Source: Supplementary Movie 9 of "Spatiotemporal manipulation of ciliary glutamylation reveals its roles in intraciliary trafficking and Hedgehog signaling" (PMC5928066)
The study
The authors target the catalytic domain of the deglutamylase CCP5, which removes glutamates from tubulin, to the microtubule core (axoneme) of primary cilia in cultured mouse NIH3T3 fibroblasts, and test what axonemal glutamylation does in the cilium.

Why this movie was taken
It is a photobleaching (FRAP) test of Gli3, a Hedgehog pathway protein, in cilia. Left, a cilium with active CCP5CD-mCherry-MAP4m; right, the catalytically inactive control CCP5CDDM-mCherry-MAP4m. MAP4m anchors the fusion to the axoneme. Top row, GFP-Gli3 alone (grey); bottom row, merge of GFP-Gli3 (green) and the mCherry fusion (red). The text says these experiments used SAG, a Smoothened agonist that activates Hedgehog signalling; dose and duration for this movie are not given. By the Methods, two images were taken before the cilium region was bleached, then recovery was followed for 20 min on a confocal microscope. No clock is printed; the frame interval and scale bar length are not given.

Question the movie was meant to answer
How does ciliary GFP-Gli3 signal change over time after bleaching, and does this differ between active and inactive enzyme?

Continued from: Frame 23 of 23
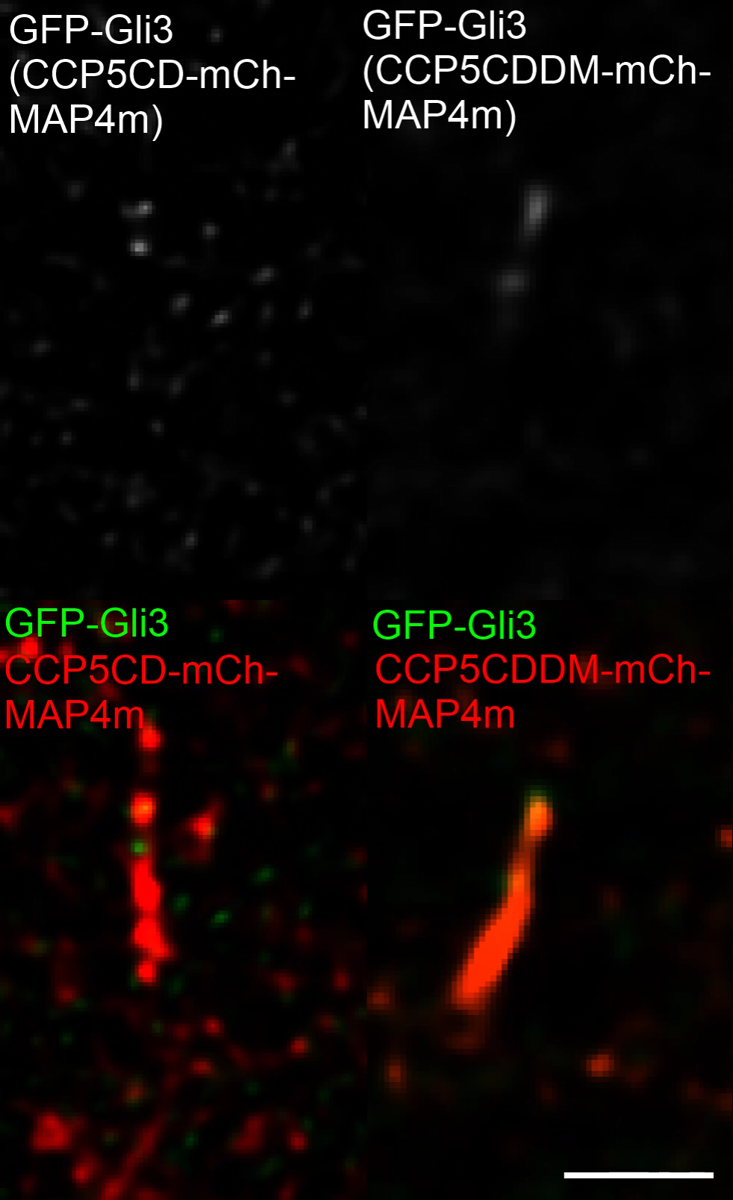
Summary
The primary cilium is a microtubule-based antenna whose Gli3 content reflects entry, exit and retention, typically at the tip when Smoothened is active. Before bleaching (frames 1–2), the inactive-enzyme cilium held a dense GFP-Gli3 tip pool and a weaker shaft pool. The active-enzyme cilium held a much smaller pool, as puncta along its axoneme. The bleach (frame 3, labelled 90 s, probably its duration) left about a fifth of the displayed signal in the first and nothing distinguishable from background in the second.

No clock is shown. If the 20 min of recovery spans the remaining frames, they are about a minute apart. In the inactive-enzyme cilium, total Gli3 signal rose to about half of the displayed starting level by about 8 min (frame 11) and peaked as a tip-to-mid-shaft strand at about 14 min (frame 17). It then fell to about a fifth by frame 20 and ended there (frame 23). In the active-enzyme cilium, puncta came and went, but signal summed along the axoneme rose to about 40% of its own baseline in frames 12–16, and again in frames 20–23, when one punctum held its place a little beyond mid-axoneme. No lasting tip pool formed. The fusion marked both axonemes throughout.

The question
The movie answers this partly. With inactive enzyme, GFP-Gli3 recovers incompletely and then declines: dim in frame 3, stronger in frames 11 and 17, weak in frames 20 and 23. With active CCP5CD, a small signal returns (frames 10, 14, 20 and 22) but stays scattered on the shaft. Relative to its own baseline, this return is not clearly smaller than in the control, and the control's percentages are upper limits because its starting tip pool saturates the display. So this pair shows far less ciliary Gli3 and no stable tip pool with active enzyme, but not a slower fractional recovery. Less Gli3 fits deglutamylation reducing its delivery or retention. It also fits other work in which GLI3 failed to reach the tip of hypoglutamylated RPE cilia under SAG (PMC6098020), and the companion movie, where bleached IFT88 returned less with active enzyme. However, residual unbleached protein, focus changes and imaging bleaching blur true entry, the noisier active-enzyme background suggests different display scaling or expression, and there is one cilium each. Rates need normalized measurements from many cilia.

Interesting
1. In the inactive-enzyme cilium, Gli3 caps the tip beyond most fusion signal in frames 1, 5 and 17, yet overlaps it in frames 11, 18 and 23. The switch between frames 17 and 18 takes a single image interval, so movement between the two channel exposures or focus is likelier than a change in the axoneme. The tip may still be a compartment with little MAP4m binding. Confidence is low. Super-resolution imaging with an axoneme label and a tip marker such as Kif7 would test it.

2. Gli3 sits in separate tip and shaft pools, and is sparse near the base where the fusion is rich. After the bleach the two pools rose and fell largely independently, which neither simple exchange nor focus alone predicts. The shaft could hold stalled transport cargo or a second binding site. The pattern is fairly certain in this cilium, its cause uncertain. Bleaching only the tip or only the shaft, with fast imaging of Gli3 and an IFT protein, would separate exchange from fresh entry.

3. The active-enzyme fusion looks beaded, with spots near the tip that sometimes appear detached (frames 5, 17 and 23). Patchy binding, tip shedding or noise could explain this. Confidence is low. Volume imaging with a membrane marker, at matched expression in both conditions, would decide.

